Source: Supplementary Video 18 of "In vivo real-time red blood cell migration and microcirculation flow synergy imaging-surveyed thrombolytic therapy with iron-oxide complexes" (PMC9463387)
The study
The authors induce a clot in a leg vessel of anaesthetised ICR mice by wrapping it in filter paper soaked in ferric chloride. They image the vessel by capillary microscopy (CM) and laser speckle imaging, untreated or after tail-vein injection of urokinase or IPN@UK (iron-oxide nanoparticles coated with urokinase, a clot-dissolving enzyme).

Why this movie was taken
It is the 12 h time point after injection in the IPN@UK group. It is a single-panel, label-free, greyscale CM view. Light is 420 nm with crossed polarizers; contrast comes from absorption by red blood cells, so blood looks dark. No dye or fluorescent marker is used. The camera runs at 60 frames per second at 11x magnification; the movie's playback rate is not stated. There is no printed clock or scale bar. The live animal or view may shift during filming.

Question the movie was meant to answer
At this time point, is there any movement of blood in the field, and if so, where and in what manner?

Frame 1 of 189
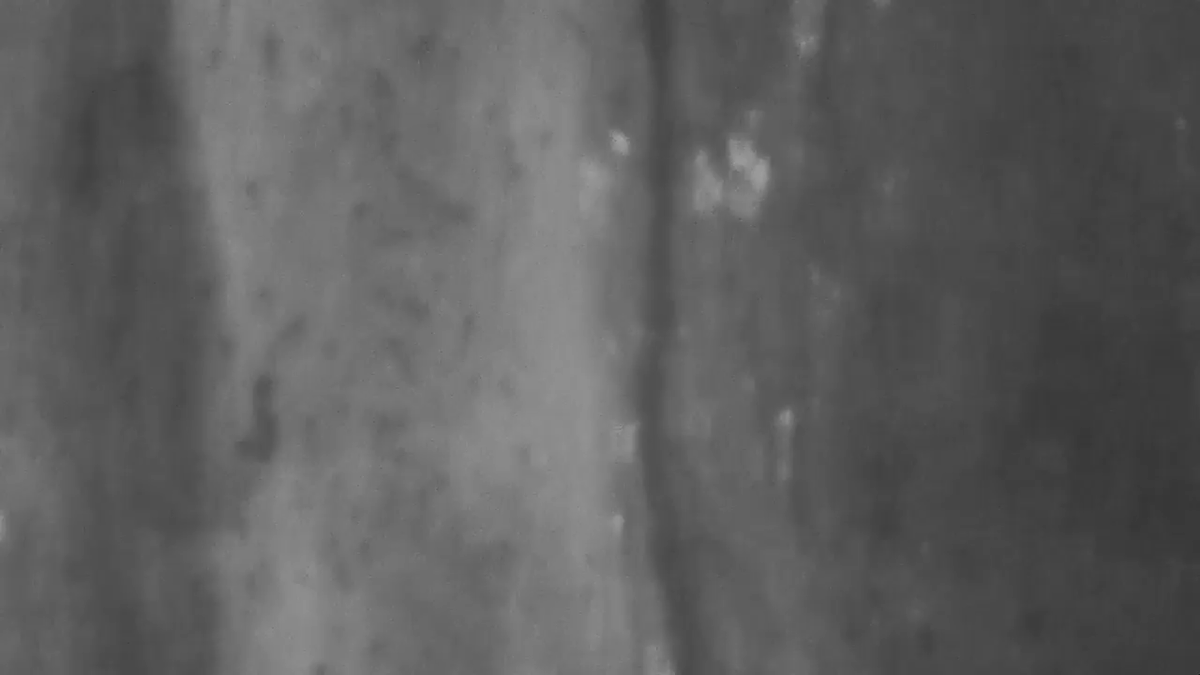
Blood in this mouse leg is carried by vessels that show up because haemoglobin in packed red cells absorbs strongly at 420 nm. The broad dark band along one side is probably a large vessel, and the thin, sharply outlined line running roughly parallel to it is probably a small arteriole or venule. The paler tissue between them holds short dark segments and specks, perhaps bits of capillary or trapped red cells. The wide dark area beyond the thin vessel could be muscle, deeper blood or weaker illumination.

Normally, heart-driven pressure keeps red cells streaming along such vessels. Ferric chloride injures the endothelium, and platelets, fibrin and trapped red cells then plug the lumen. Urokinase converts plasminogen to plasmin, which cuts fibrin; the iron-oxide carrier is meant to improve its delivery. The movie asks whether blood moves 12 h after that treatment.

At this moment the broad vessel contains blood, but unevenly: darker lengthwise streaks alternate with paler ones, and its edge is soft. Such streaks could be red-cell-rich streams, residual clot or overlying tissue. The thin vessel looks continuously filled. Filling alone does not prove perfusion, since stagnant blood absorbs just as well, so flow remains undecided until later frames.

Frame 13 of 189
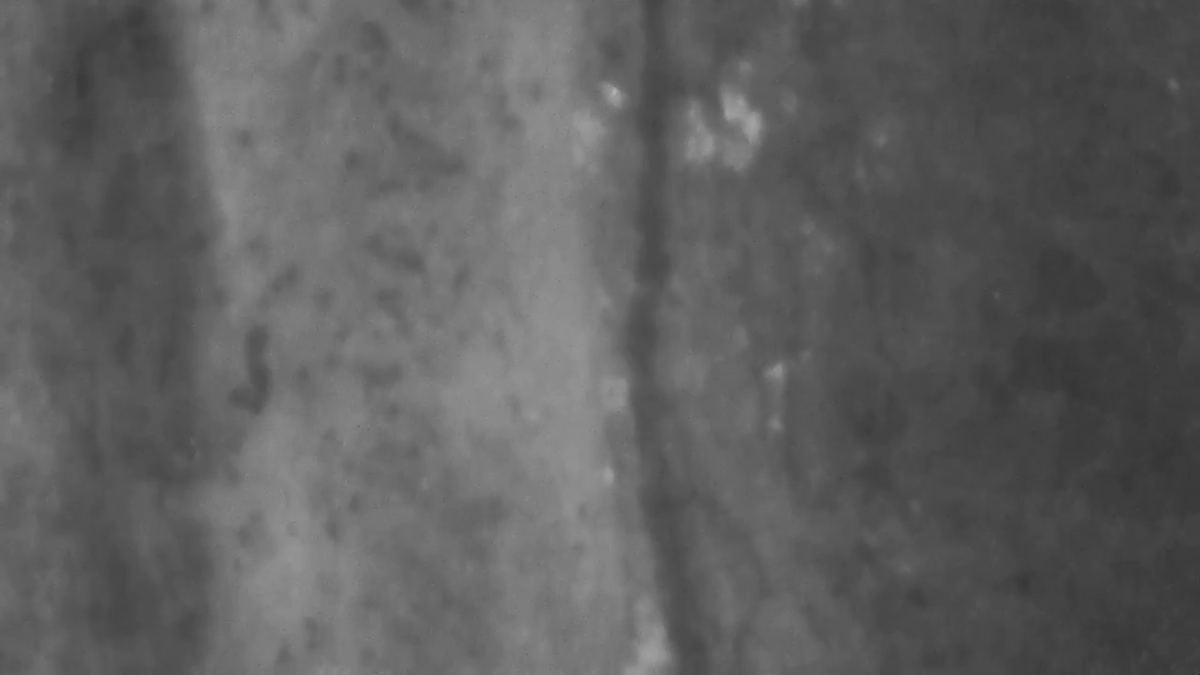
The leg tissue is moving as one piece, and no blood flow can be separated from that motion yet. The thin vessel, the pale flecks beside it and the hooked dark segment at the broad vessel's edge all slide the same way along the vessel axis, quickly at first and then more slowly. A shared displacement like this is probably breathing, muscle relaxation or drift of the limb, since flowing red cells would move relative to their vessel walls.

The dark specks between the vessels keep their spacing and travel with the tissue, so they are more likely fixed structures, such as capillary pieces, pigment or stranded red cells, than cells in transit. They look crisper mainly because focus has improved.

The thin vessel stays continuously filled, and its slight kink moves with its surroundings. No distinct gap or cluster of red cells can be followed along it. Uniformly packed blood could be streaming without visible markers, so stasis isn't established either, and the broad vessel's streaks remain equally ambiguous.

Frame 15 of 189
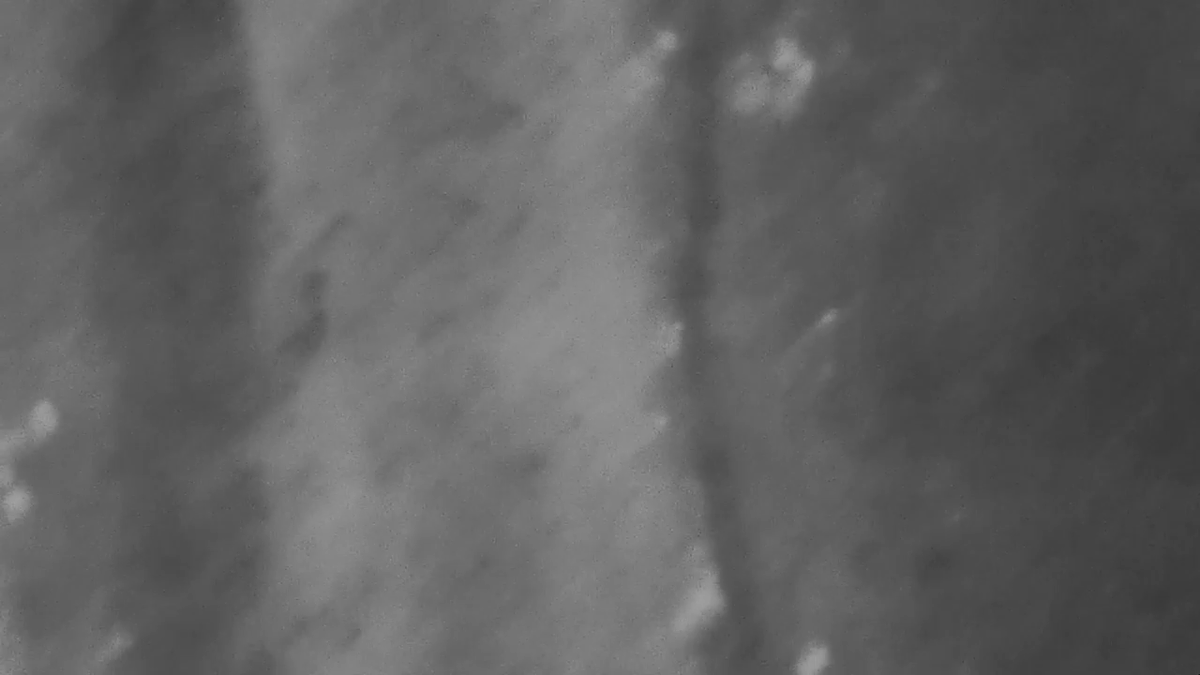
The leg has jerked sideways as well as along the vessels, so this interval shows body movement rather than circulation. The hooked dark segment, the pale flecks and the thin vessel with its kink all travel obliquely together by a similar amount over just two frames. Earlier the slide was mostly along the vessel axis. Such an abrupt shift fits a breath or a muscle twitch pulling on the limb, though a nudge to the stage or camera would look the same.

The fine dark specks between the vessels have faded into oblique streaks because they moved during each exposure; they have not been washed away, and the streaks are not red-cell tracks, since they cross the vessel axis and match the tissue's path. The thin vessel remains filled and unbroken, its softer outline giving no evidence of dilation. Any red-cell motion inside either vessel is masked, so perfusion at 12 h is still undecided.

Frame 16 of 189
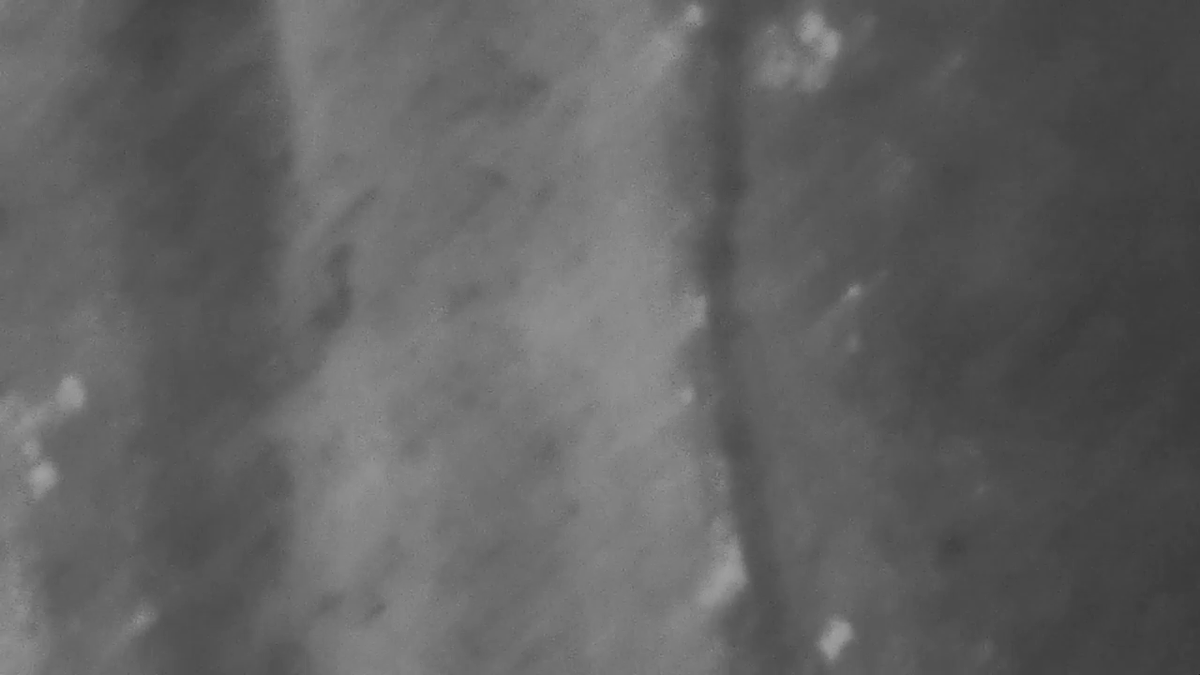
The leg is still being carried obliquely in the same direction and at nearly the same pace as before, consistent with one continuing breath or twitch, although movement of the stage or camera remains possible. Within a single frame the hooked dark segment, the pale flecks and both vessels shift together by nearly the same amount, so the tissue moves without obvious stretching. Specks remain drawn out along this path; the hooked segment is a little crisper, but the leg has not yet slowed.

The thin vessel now offers one weak clue about its blood. A slightly darker stretch just below its kink keeps its place relative to the neighbouring flecks, so it has not visibly advanced along the lumen. It could be a slow or stationary cluster of red cells, or simply a thicker or deeper part of the vessel. One blurred interval cannot separate these, and uniformly packed red cells could stream through unseen. Perfusion remains undecided in both vessels.

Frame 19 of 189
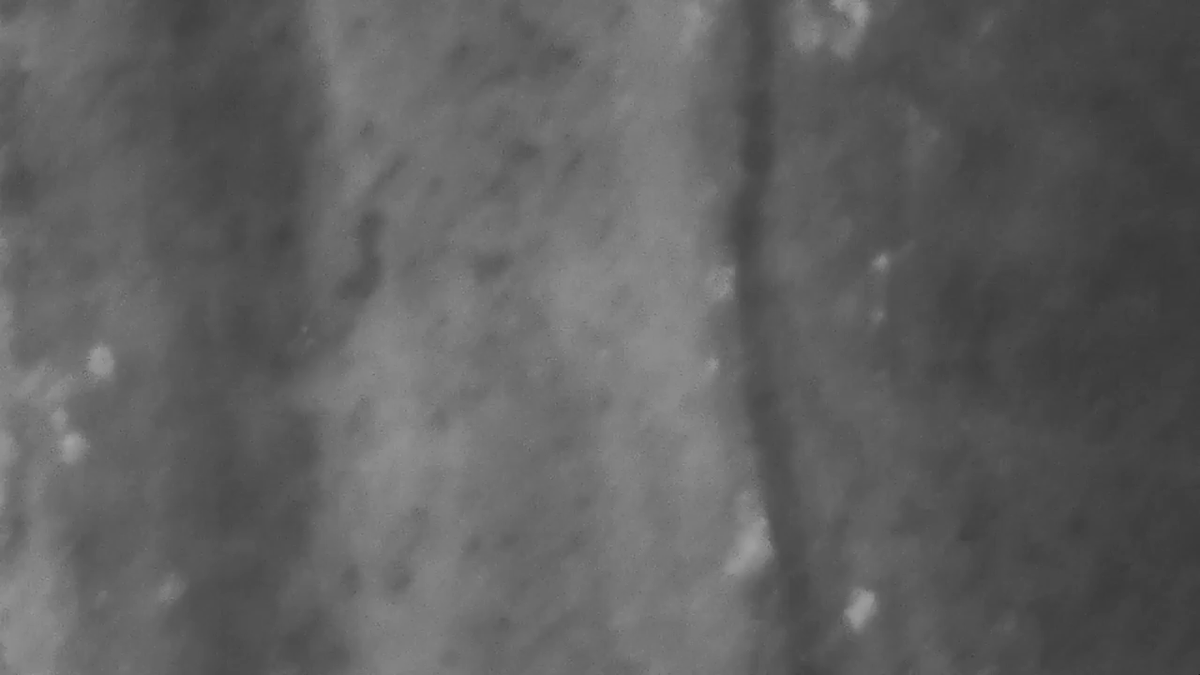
The leg is still being carried obliquely the same way but has slowed, now taking nearly equal steps about a third as long as before, as though one breath or muscle relaxation is dying away; stage or camera drift would look the same. The hooked segment, the pale flecks and both vessels move together by almost the same amount, so the tissue shows no stretching. Specks between the vessels are rounder than before, as expected of slower motion, but the leg has not come to rest.

The darker stretch near the thin vessel's kink again travels with its neighbouring flecks. Its fixed place over three further frames argues against a fast-moving cluster of red cells and favours a locally thicker or deeper lumen, though stagnant or very slow cells remain possible. The vessel stays filled, with no gap or cluster visibly advancing along it, and the broad vessel's streaks show no separate motion. Densely packed cells could still stream unseen, so perfusion remains unproven.

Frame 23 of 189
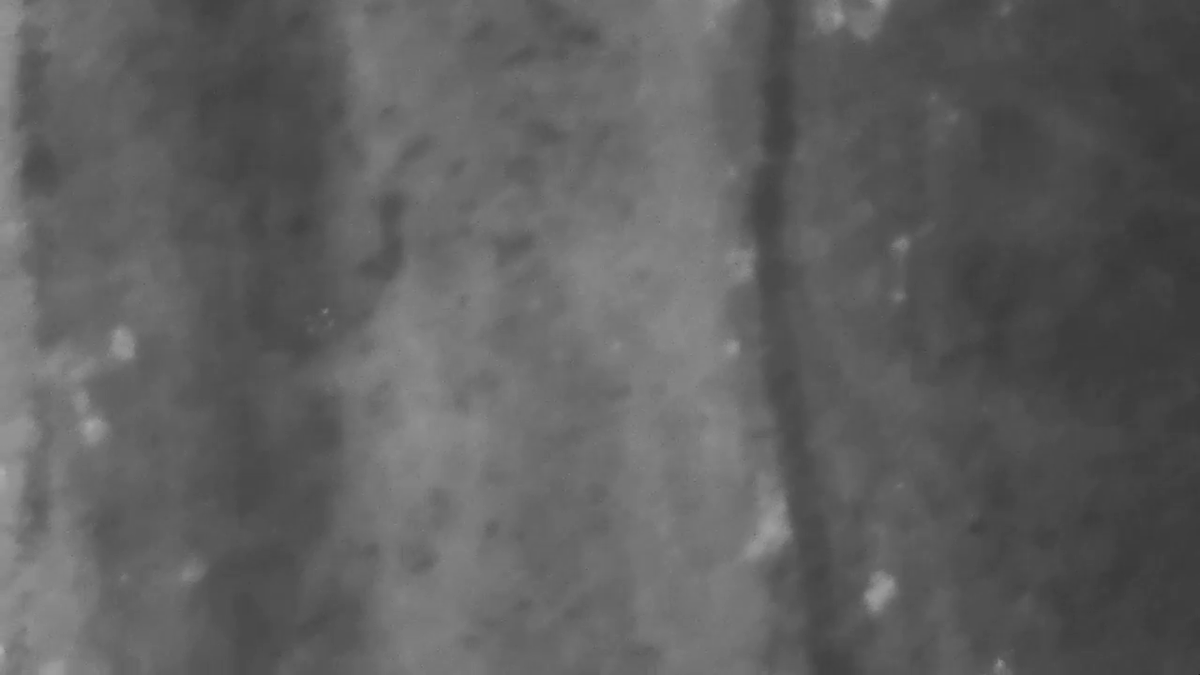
The leg nearly pauses and then moves off again in the same oblique direction, with the sideways part growing over the last two frames. That uneven pace corrects my earlier picture of one smooth continuing motion. It could be a breath, a muscle twitch or stage drift, and this short interval cannot separate them. The hooked segment, the pale flecks and both vessels shift together by nearly the same amount, so nearly all the movement is tissue displacement.

The movement brings in a paler strip beyond the broad vessel, bordered by an irregular dark margin. This is perhaps tissue at its far side, in which case the darker and paler lengthwise streaks may all lie within one wide lumen. Along the broad vessel's near margin, below the hooked segment, faint dark patches may be gaining slightly on the tissue, toward that segment. Four partly blurred frames are too few to call this flow, but it is the first hint of blood moving relative to a wall.

The thin vessel remains continuously filled, and its darker stretch stays at the kink, further favouring a fixed vessel feature. Perfusion is still unproven in both vessels.

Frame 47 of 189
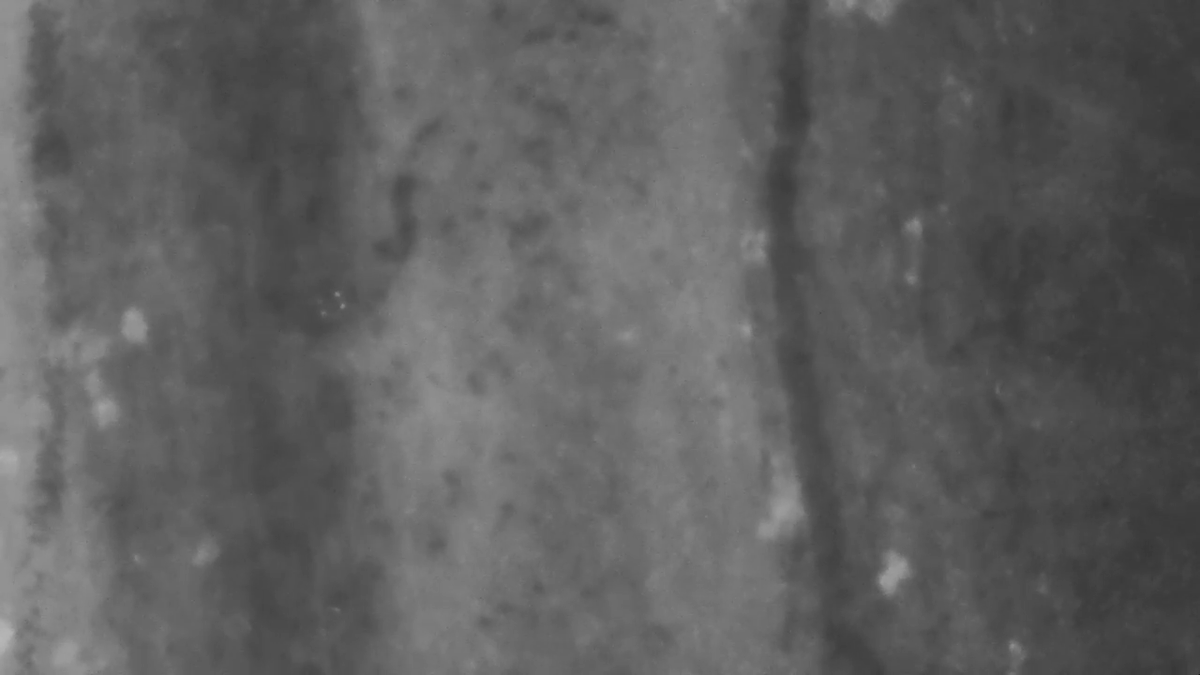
Blood is moving slowly along one side of the broad vessel, and the leg's rest now exposes it. The leg finishes its oblique move over roughly the first eight to twelve frames, then lies almost still without springing back. Meanwhile small dark patches, probably clumps or denser streams of red cells, travel along the vessel's near margin toward the hooked segment. They cover about one thin-vessel width in five frames in the lower stretch, but need 20 frames or more close to where pale tissue juts into the band. The surrounding specks and flecks hold still, so this is motion within the tissue rather than of it.

The patches keep to a strip along the vessel's edge, and the tissue just outside it shows none, which fits blood near the wall. A slender vessel lying along the margin is also possible; a film of fluid on the surface seems less likely, because it should spread past the edge. The wide streaks deeper in the band stay fixed, perhaps because overlying tissue or uniform blood hides any movement there. A fainter patch in the lower band may drift the same way.

The thin vessel stays evenly filled, with its darker stretch at the kink and no advancing cluster or gap. The shift also exposes it bending, or perhaps joining a branch, at its lower end.

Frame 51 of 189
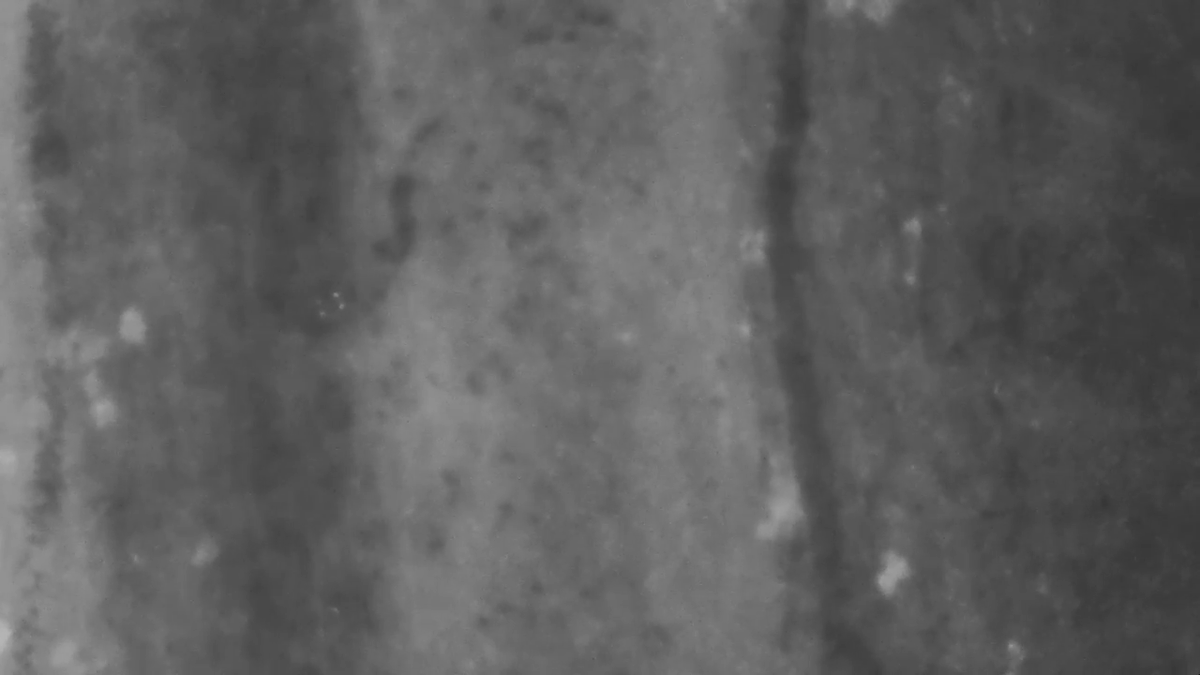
Blood keeps creeping along the broad vessel's near margin toward the hooked segment while the leg stays almost at rest. Over these four frames its dark patches advance by roughly a quarter to two thirds of the thin vessel's width, faster in the lower stretch than near the jutting pale tissue, while specks and flecks make only a slight shared shift. The steady direction across successive intervals makes flow a better explanation than changing focus, which would not carry patches one way.

The slowing toward the pale projection suggests that something there, perhaps a bulge of the wall or residual clot, holds back blood beside it. The broad vessel's wider lengthwise streaks persist deeper in the band and show no movement.

In the thin vessel the column of red cells remains unbroken, and the darker stretch is still at the kink, as expected of a fixed part of the lumen. Four frames, about 0.07 s if every camera frame is kept, are too few to exclude very slow creep there, and fast, evenly packed blood could pass without visible markers.

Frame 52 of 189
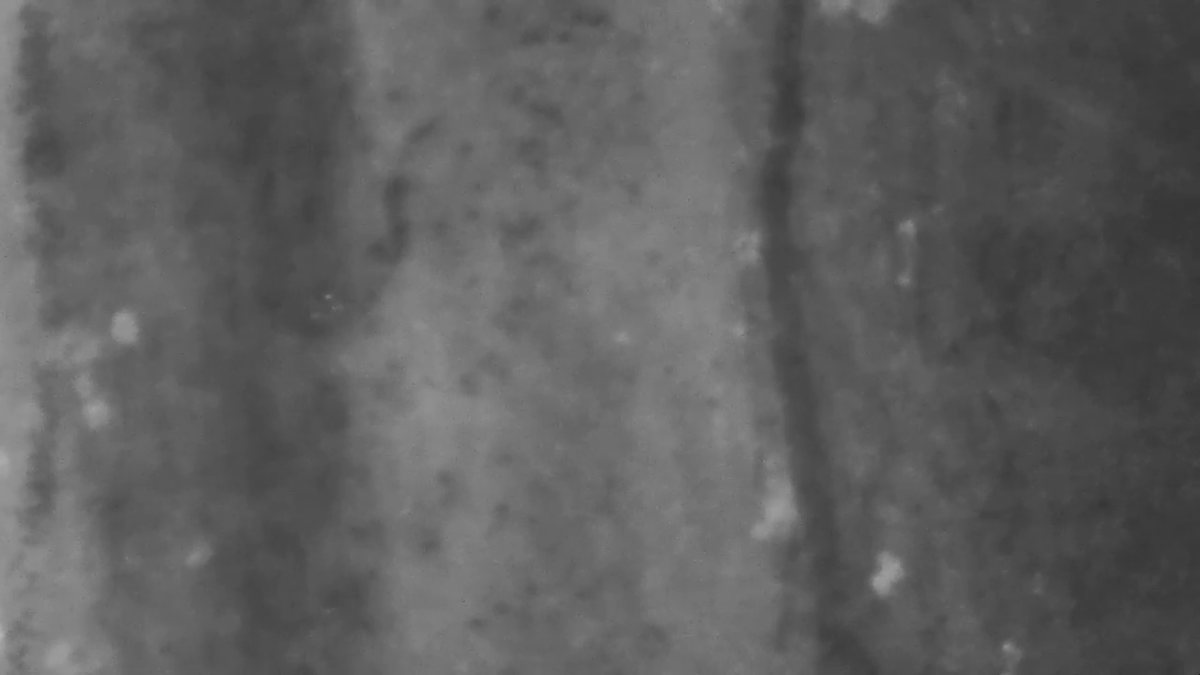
The leg moves sideways again in this single frame step, which accounts for most of the change. Both vessels, the hooked segment and the specks between them shift together, almost straight across the vessel axis, toward the broad vessel's far side. The shift is somewhat larger near the broad vessel than near the thin one, perhaps a trace of tilt or stretch.

This direction reverses the sideways part of the earlier move, and the pale strip beyond the broad vessel is narrowing again. A partial return may be starting, as in breathing or elastic recoil, although stage drift is still possible.

Blood at the broad vessel's near margin still advances toward the hooked segment by about the same small step as before. Because this lies along the axis while the leg moves across it, body movement does not explain it. The wider lengthwise streaks and the dark patch at the far margin move with the wall. The thin vessel stays filled, with nothing seen to travel along it.

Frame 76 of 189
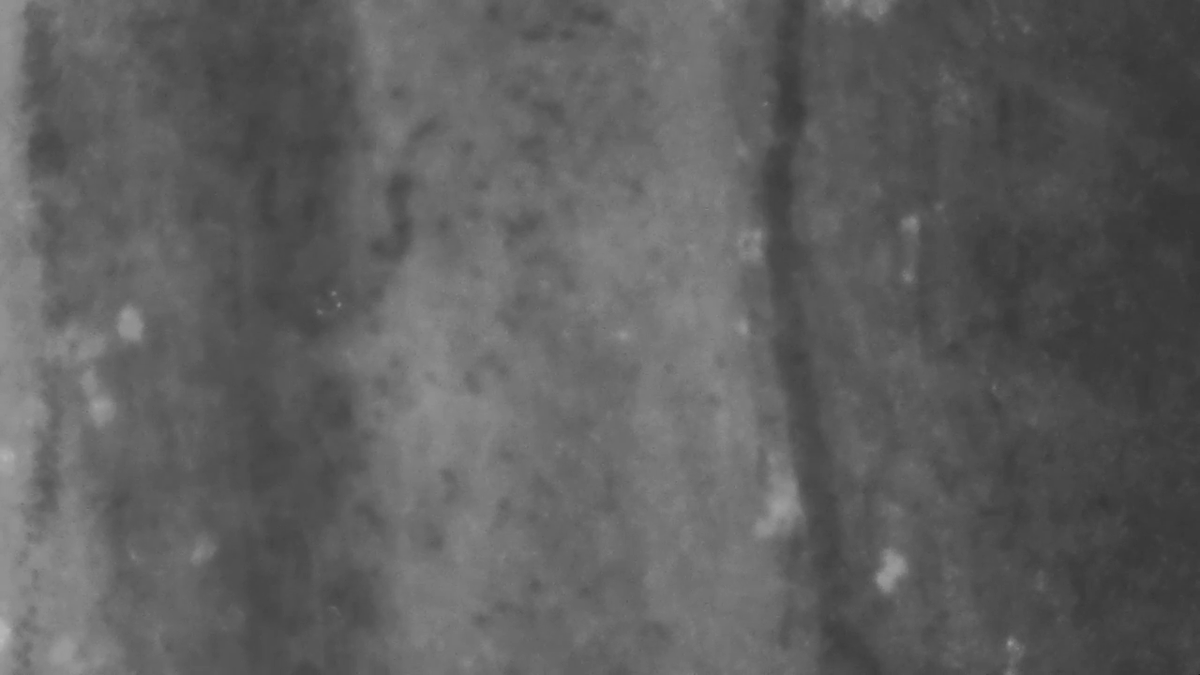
Slow blood flow continues along the broad vessel's near margin through a long rest of the leg. Dark patches pass one after another toward the hooked segment, taking roughly seven frames per thin-vessel width in the lower stretch and slowing severalfold near the pale projection. They move about half as fast at the vessel's edge as slightly farther into the band. That gradient is expected beside a wall, since blood in a round channel moves fastest at its centre (PMC12758828). A fixed spot in the slow zone also grows darker, perhaps as red cells pack there.

The leg itself makes a brief sideways recoil within the first few frames and then holds its place to within small wobbles, so the previous sideways step was probably a short twitch or vibration and not a sustained return.

The thin vessel stays filled, its darker stretch remains at the kink, and no cluster or gap advances along it. If the frames run at 60 per second, the rest lasts about a third of a second, probably more than one mouse heartbeat, yet the thin vessel does not visibly widen in rhythm. It could be venous, weakly perfused or blocked, its pulses could be too small to resolve, or uniform blood could be passing unseen.

